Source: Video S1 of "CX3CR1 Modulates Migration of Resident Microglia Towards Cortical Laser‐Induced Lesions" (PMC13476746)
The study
The authors use a two-photon laser to make a small lesion in the somatosensory cortex of living mice, image microglia repeatedly through a cranial window, and test whether the fractalkine receptor CX3CR1 affects how they respond.

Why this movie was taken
It is part of the basic description of the response over days. Microglia express GFP from the Cx3cr1 locus (Cx3cr1-gfp mice; the caption does not say whether this animal has one or two gfp copies). Left panel: microglia in green. Right panel: each white dot is one individual microglial cell. The lesion was aimed at the middle of the imaged field. Mice were briefly anaesthetised for each imaging session, every 4-6 h up to 72 h. Frames are probably maximum projections of 20 slices spanning 60 µm, in a field about 600 µm wide. Scale bar 50 µm. The file opens with a title card; a clock in hours is printed later.

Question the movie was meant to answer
Over 72 h after a laser lesion, do microglia change position, number or shape, and if so where and when?

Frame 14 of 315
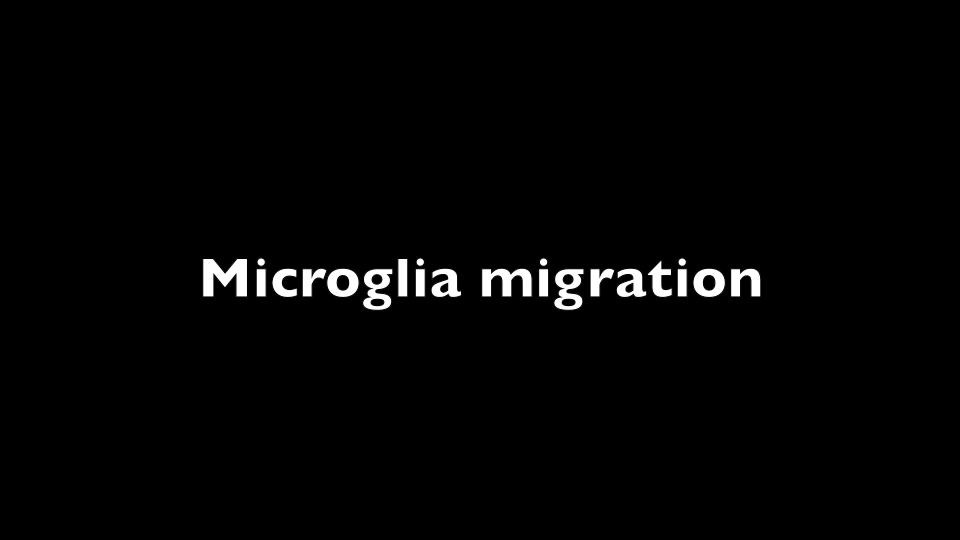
Microglia are the resident macrophages of the cortex, and in healthy tissue they tile the parenchyma: each soma stays nearly still while fine, branched processes continually sample its own territory of neurons, synapses and vessels. In other two-photon work, a small laser burn releases ATP, and nearby microglia sense it (as ADP) through P2Y12 and send processes to enclose the damage within minutes to an hour. Whether whole cells then relocate is a slower matter, and sessions every 4-6 h over 72 h suit that question better than they suit process motility.

GFP replaces coding sequence at the Cx3cr1 locus, so one copy leaves a single working receptor allele and two copies leave none; which applies here is unstated. Neurons supply the ligand, fractalkine. More cells near the lesion could come from migration, local division or blood monocytes, which also express Cx3cr1, while fewer could mean death, departure or lost GFP. Individual dots help separate these, although 4-6 h gaps make identities uncertain.

No tissue is shown yet, only a card reading "Microglia migration", so the state of the cells is unknown. The title gives the authors' interpretation; the evidence has to come from the somata themselves.

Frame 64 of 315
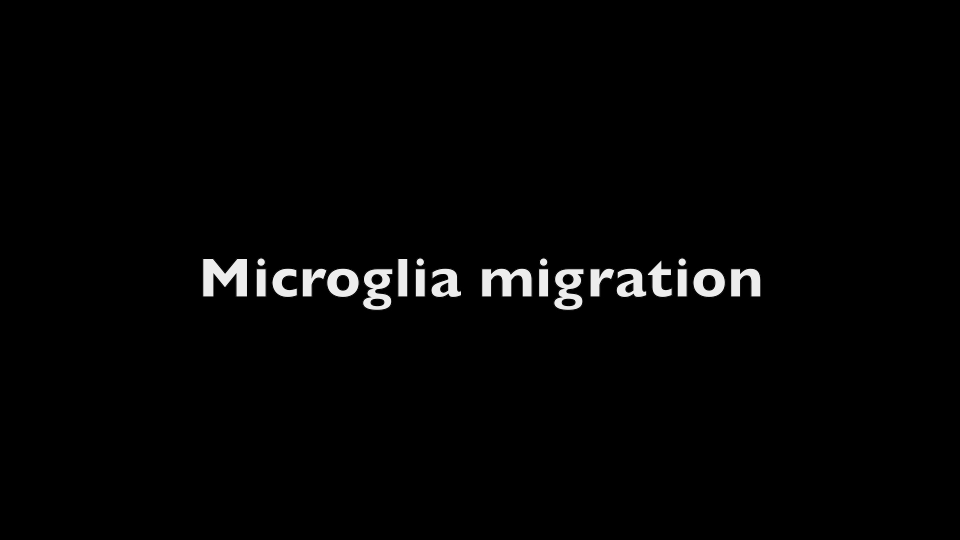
No microglia are in view yet: the title card is still up and only beginning to fade, so this interval says nothing about the cells, and none of the 72 h of biological time has been shown.

When tissue appears, the first thing to establish is the baseline. In uninjured cortex, microglial somata are spaced fairly evenly, roughly 50-60 µm apart, so a field about 600 µm wide and 60 µm deep should hold on the order of a hundred or more cells. Against that regular spacing, directed migration would show as somata shifting toward the lesion while the tissue they left becomes sparser. Division or monocyte entry would instead add cells near the lesion without thinning the surroundings.

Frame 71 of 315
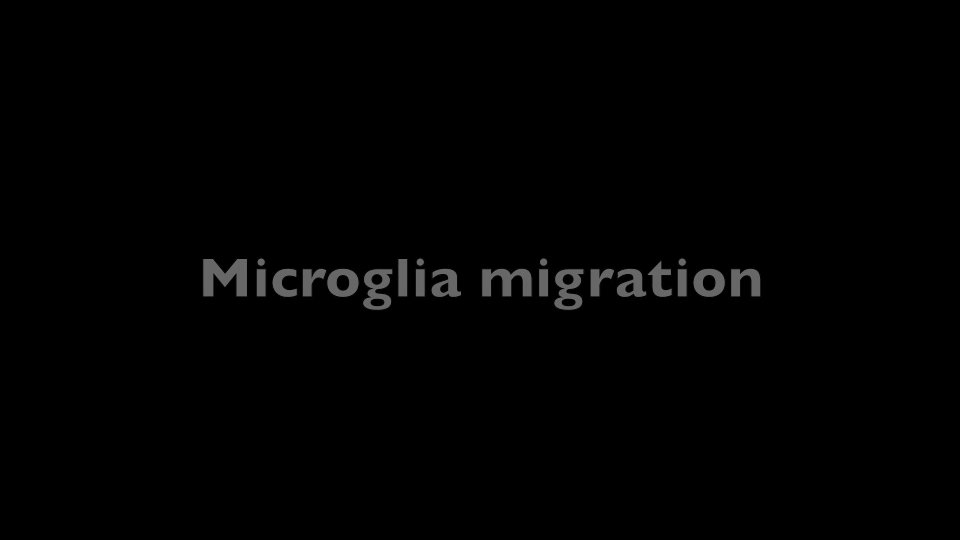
The microglia are still out of view: only the title card fades over this interval, so it adds no evidence about their position, number or shape, and the 72 h of tissue time has yet to begin.

Shape will need reading separately from position once tissue appears. In other cortical injury studies, microglia near damage polarise their processes toward it within the first hour while the somata stay put, and over the following day or so many thicken, shorten their branches and may begin to move. A brighter GFP patch at the lesion could therefore come from converging processes alone, so the individual cell dots will be the better test of whether somata have actually relocated.

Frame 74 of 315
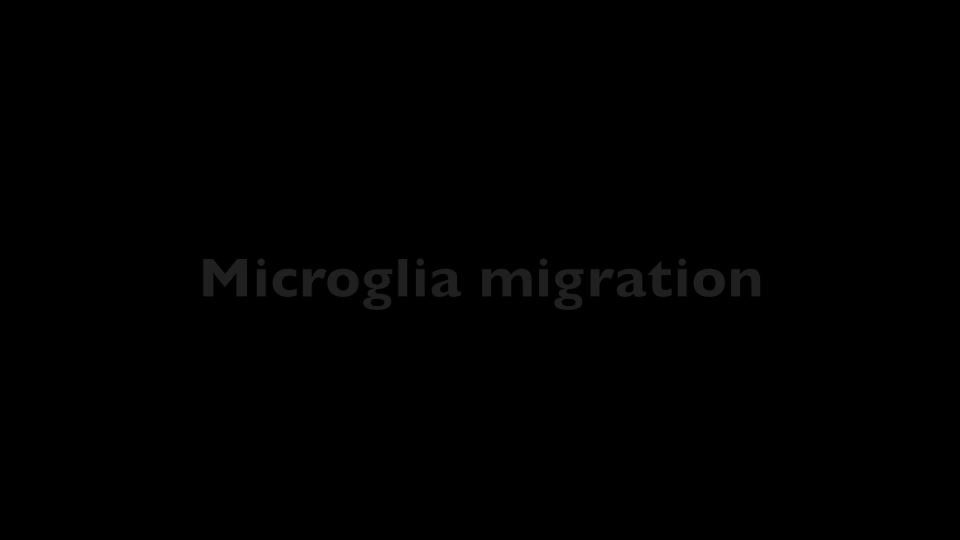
The microglia have still not appeared. Only the title card fades further, almost to black, so no tissue time has passed and nothing can yet be said about the cells' position, number or shape.

One caution applies to the counts once tissue appears. The cortex is continuous above and below the roughly 60 µm slab that was probably projected, and a lesion's chemical signals should spread in depth as well as sideways. Microglia could therefore enter from above or below and look like new cells, with no division and no thinning of the surrounding tissue in view. This qualifies my earlier note, which treated a gain without thinning as a sign of division or monocyte entry.

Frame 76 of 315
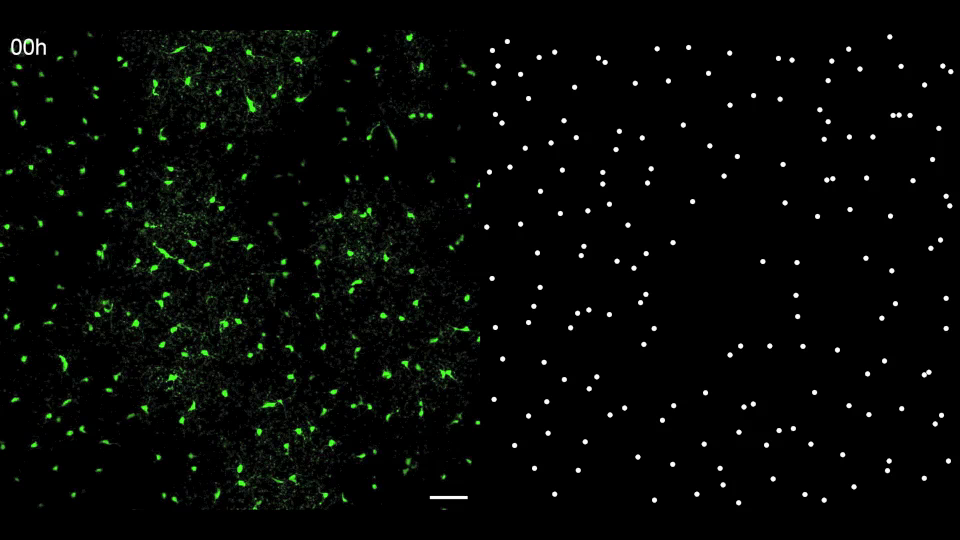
Microglia are still dispersed through the cortex at the printed 00h, with no cluster or GFP-rich ring at the field's centre, where the lesion was aimed. About 170 cells are dotted, one per 48 µm square of tissue; nearest neighbours are typically 28 µm apart, because the projection stacks cells from different depths. That is roughly what territorial tiling should give. Most somata are compact with short stubs; a few elongated cells could be vessel-associated microglia or perivascular macrophages.

The dots leave a central gap about 160 µm wide, but about ten GFP-positive somata sit inside it, and others are undotted across the field. The gap therefore cannot be read as microglial death or departure; the dots are a chosen set of cells, not a census, and later dots entering the gap must be checked against GFP.

The clock does not say whether 00h precedes the burn. In the study's own recording of the first 75 min (Video S2), a bright ring marks the burn within 5 min; none is visible here, so 00h is probably the uninjured baseline. Fine processes are mostly lost, appearing as patchy speckle, perhaps because of uneven signal, so unbranched-looking cells are not necessarily activated.

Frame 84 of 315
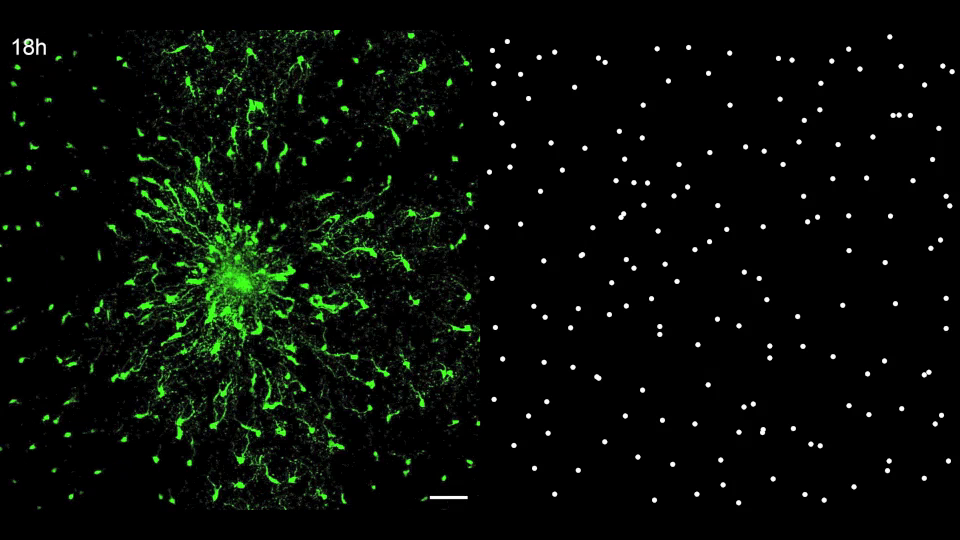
The microglia have polarised toward the lesion, and their cell bodies are already following. By 12h, cells out to about 200 µm aim long processes at a dense bright core, and roughly a fifth of the tracked somata, mostly starting 90-285 µm out, have left their 00h positions, typically by about 20 µm. From 12h to 18h about 50 somata move a similar distance in half the time, 3-4 µm per hour, so recruitment is accelerating; tracked cells within 100 µm of the centre rise from 6 to 13. Many cells are now elongated, with a long leading process and the soma behind, as in a migrating cell. The 12h gap hides when travel began, but in the study's recording of the first 75 min (Video S2) processes reach the burn within about an hour while somata stay put.

Somata beyond about 300 µm hold their places. The tracked cells show relocation of nearby residents directly. Their nearly fixed total, 170-172, cannot exclude division or monocyte entry, because it would also result if only traceable cells were dotted. In the core, crowded processes, undotted somata and perhaps autofluorescence from the burn overlap.

An initial ATP burst probably cannot sustain this alone; continuing release from dying cells, complement or chemokines could prolong the cue. The movie does not identify it, nor test CX3CR1.

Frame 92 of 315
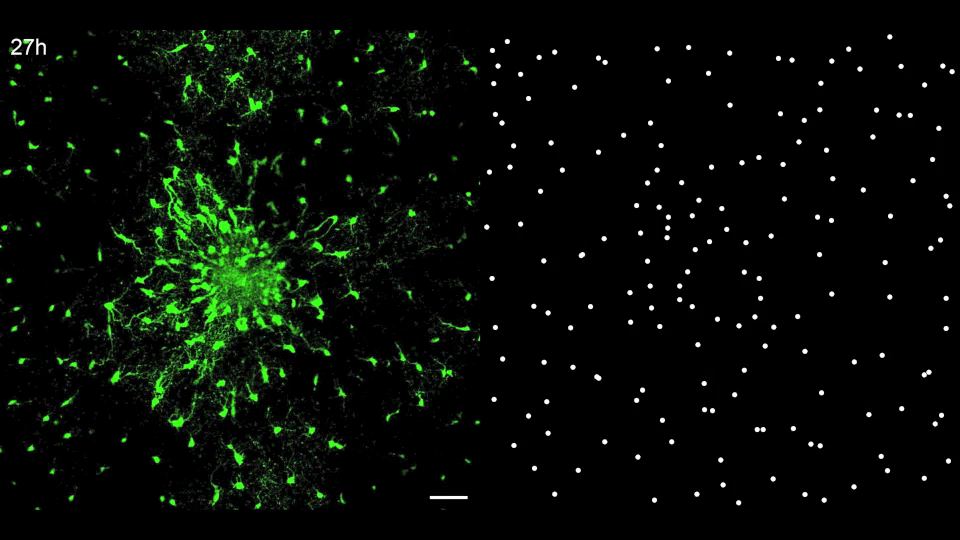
The microglia have gone from reaching for the lesion to gathering around it. Between 18h and 24h about 45 tracked somata moved inward, typically by 20 µm or 3-4 µm per hour, from all sides in similar measure; about 20 more moved by 27h, and the average pace within 250 µm fell by roughly a third. Tracked cells within 100 µm of the centre rose from 13 to 21. Cells already about 50 µm from the centre barely moved, so newcomers pack behind them and the central dot gap hardly narrows. GFP-positive somata still lie undotted inside it.

The arrivals are thicker, often with shorter leading processes, as expected when somata catch up with their leading ends. The innermost cells probably stop where the cue is saturated, or where debris and neighbours block them. One rounded cell with a dark interior could hold engulfed material, though this is only a guess.

Tissue 150-200 µm out gives up tracked cells, 26 falling to 21, while somata beyond 300 µm almost all stay put. Gain near the lesion matched by loss farther out is the signature of local recruitment. The steady dot total adds little, since newly made or newly arrived cells may simply not be dotted; entry from above or below and some division remain possible.

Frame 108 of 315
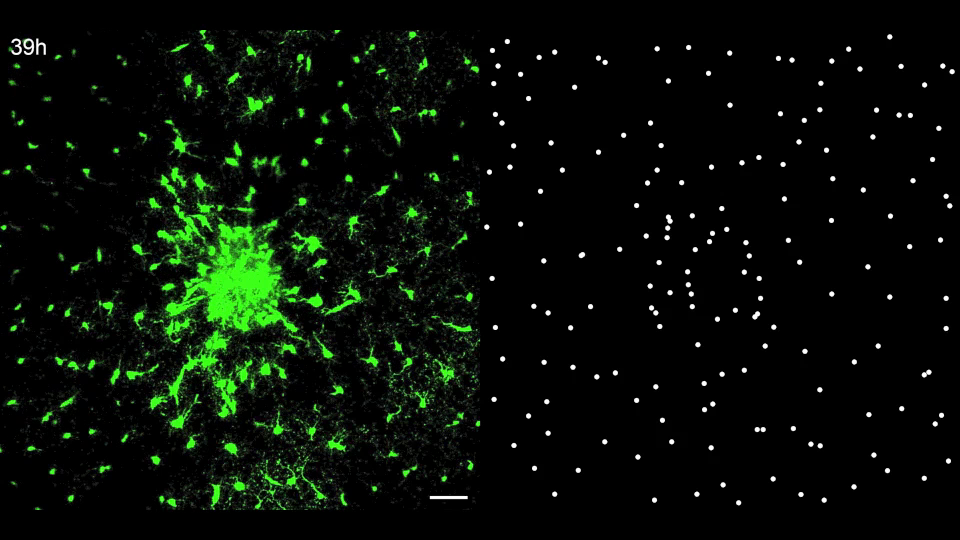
Recruitment is slowing because fewer microglia are on the move, and the cells are settling into a dense cluster. Tracked somata that advance drop from 14 (27-30h) to 11, then 6, then 2 (36-39h). Those that do move still typically cover 15-25 µm between sessions, so the fall reflects how many cells travel more than how fast each goes. A few of the longest dot steps may be changes of identity in crowded tissue. Most cells beyond 200 µm held their positions. The dots do not test whether division or monocyte entry also adds to the cluster.

Many long leading processes have shortened and thickened, and neighbouring cells now crowd together. The cells are probably switching from travel to barrier formation and debris clearance, perhaps as the cue weakens or neighbours block the way, though the movie shows neither containment nor engulfment directly.

The core's GFP signal rises sharply from 33h to 39h. Tighter packing or undotted arrivals could contribute, but distant processes also become more visible, so brighter imaging probably explains part of it, and the core cannot be read as a cell count.

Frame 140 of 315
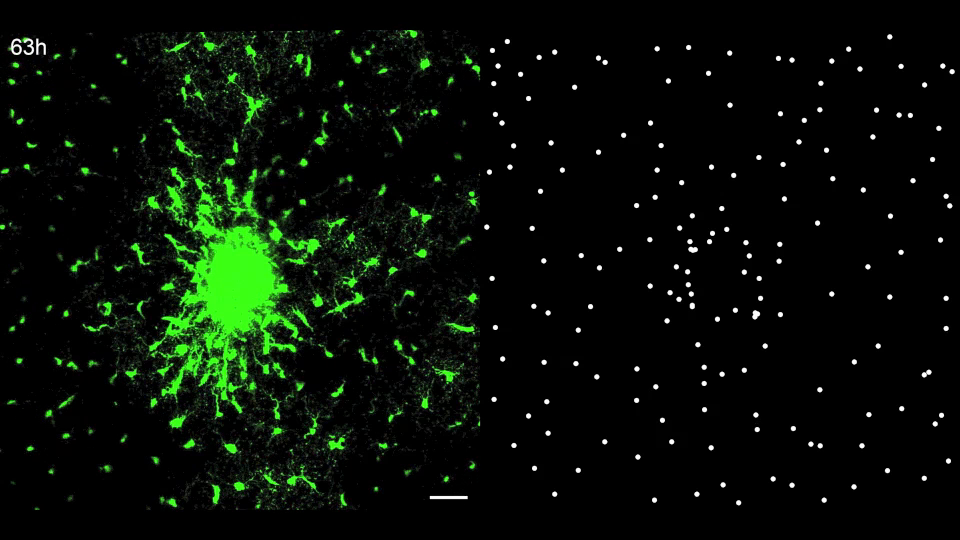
The microglia are consolidating a compact, radially organised cluster while slow recruitment continues, and outside it some cells now appear to divide. From 39h to 63h the tracked somata within 75 µm of the centre held their places, while about 20 others, starting mostly 80-200 µm out, moved typically 15-25 µm inward, about 1 µm per hour averaged over the day, with no flank clearly lagging. Most distant cells still hold.

On one flank, 150-205 µm from the centre, single somata give way to pairs. By 57h a second soma sits at the end of one cell's long process; between 60h and 63h a forked cell's thickened arm becomes a separate soma, and a round cell becomes two side by side. Only one cell of each pair is dotted. This resembles division, which the study documents in its own lesion (Video S3). After laser microbleeds, division was seen from about 40h in a shell near 175 µm (PMC6019563). Entry from another depth remains possible, as no division marker is shown.

The irregular clumps at the core's edge have become a rounder mass ringed by elongated cells pointing inward. This suggests a packed palisade that could wall off damage and share debris clearance, though neither function is tested here. The core is saturated with GFP and largely undotted, so division, death or monocyte entry there would go unseen.

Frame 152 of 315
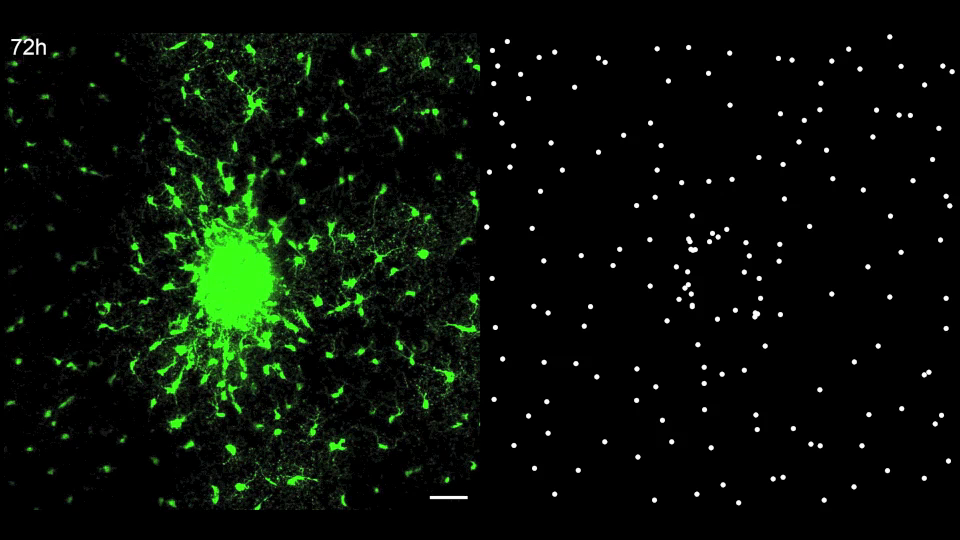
The microglial cluster holds through 72h, with only a trickle of further recruitment. Most tracked somata keep their 63h positions; eight advance, typically 15-20 µm or about 2 µm per hour averaged over the interval. Migration has thus not stopped completely, but there is no sign of dispersal: cells are probably held by residual cues, adhesion or continuing debris clearance.

The paired somata outside the cluster persist as distinct cells, which makes chance overlap less likely. In a fourth place on the same flank, about 190 µm out, a body drawn out from one cell has become a separate soma by 66h. The dots still mark one cell per pair, so apparent division adds cells that the dot total, about 170, does not register.

The dense GFP core persists, while cells around it appear as more separate, shorter, inward-pointing bodies. The surround dimmed by 66h-69h but recovered by 72h, and the bodies stay separate, so the looser arrangement is probably real. Fine branches are clearer on one flank at 72h, which could mean early re-ramification but may also reflect better signal.

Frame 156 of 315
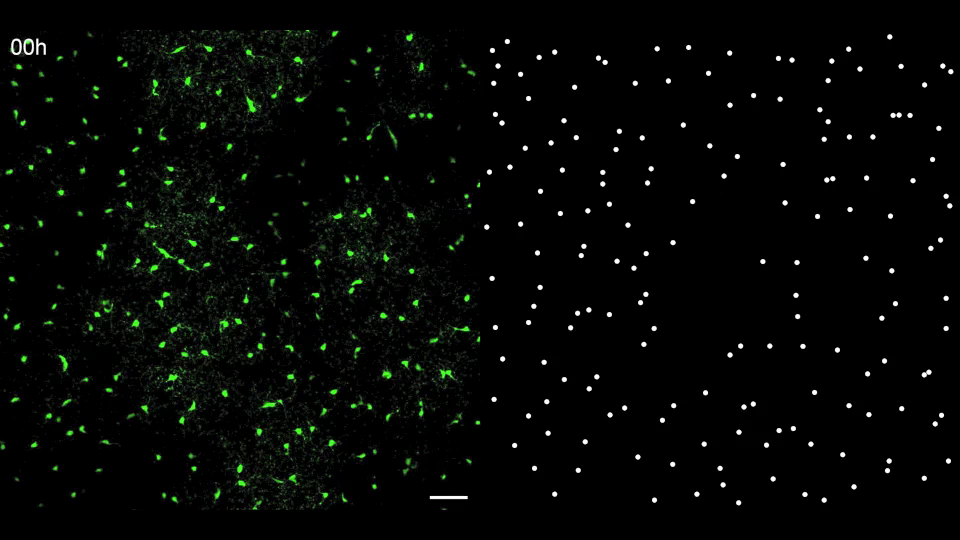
The microglia have not dispersed: the printed clock returns from 72h to 00h, so the movie has restarted and the cells are back in their dispersed baseline, with no recovery implied. The restart does put start and endpoint side by side. Dots near the field's edges largely coincide, whereas most of those that began within 250 µm of the lesion (about 63 of 78) end more than 10 µm closer, several of them crowded around the core. At 250-300 µm only about a third do so, and beyond 300 µm almost none. This graded boundary fits a local cue drawing in nearby residents and fading with distance.

Only a few GFP-positive somata occupy the core's later footprint at 00h, about 100-130 µm across. Those residents alone probably could not fill it, so incoming processes, and probably undotted cells, must contribute. Somata near the lesion also look larger at 72h, consistent with activation, although brighter signal exaggerates size.

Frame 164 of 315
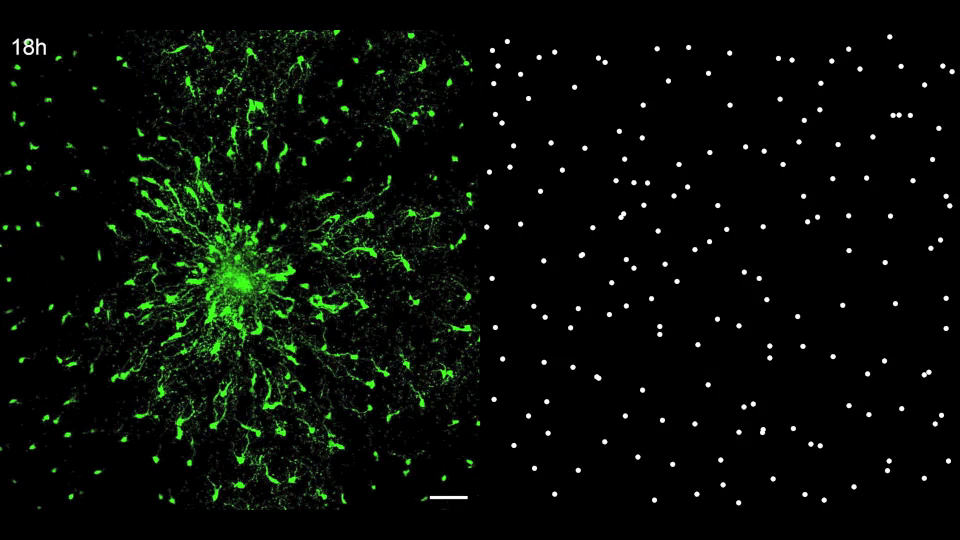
The movie is replaying the same 00h-18h response, so this is not a second lesion. By 12h, the microglia have sent long processes into the core; most somata are still at their starting positions, but about a fifth have already shifted inward, and many more follow by 18h. Polarisation is thus more widespread than travel at 12h. The study's recording of the first 75 min (Video S2) shows processes reaching the burn well before nearby somata move, so sensing and pointing alone probably do not trigger relocation. The cells may need hours to remodel their cytoskeleton and adhesions, or a longer-lasting cue.

The response is also staggered around the lesion. One flank and the tissue next to it already showed long aligned processes by 12h, whereas several cells on the opposite flank still looked locally branched and became clearly elongated toward the core only by 18h; somata on that later flank had also advanced less by then. Uneven cue spread, vessels or tissue texture could cause this, though patchy signal may exaggerate it.

A ring-like GFP profile, a few soma-widths across, lies beside elongated cells on the later flank at 18h. Processes curving around a capillary or debris, or simple overlap, would explain it.

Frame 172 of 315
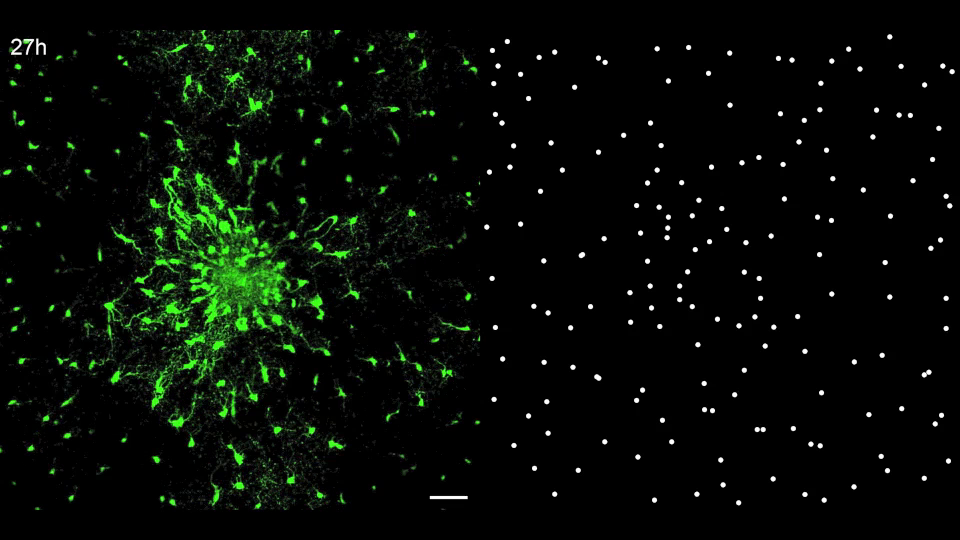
This is the replay's 18h-27h, the same recruitment phase: the largest share of soma travel falls before 24h, and the average pace then eases by about a third rather than stopping. What stands out this time is how the microglia arrange themselves on arrival. At 18h, processes converged on a small bright focus edged mostly by elongated bodies. By 24h a rosette of rounded somata surrounds a broader, hazier GFP-positive centre, and it persists at 27h. The arrivals have probably retracted their trailing ends and rounded up against the damage while still sending processes inward. Many rosette cells are undotted, so the tracked dots probably understate recruitment, though some may be residents that only now became distinguishable.

One hairpin-shaped cell at the outer flank barely moves from 24h to 27h, perhaps bent around a vessel or other obstacle.

The 18h ring on that flank is gone by 24h, so it was probably transiently overlapping cells. A different structure, a rounded cell with a dark centre, sits at the core's edge at 24h and 27h; engulfment there remains only a guess.

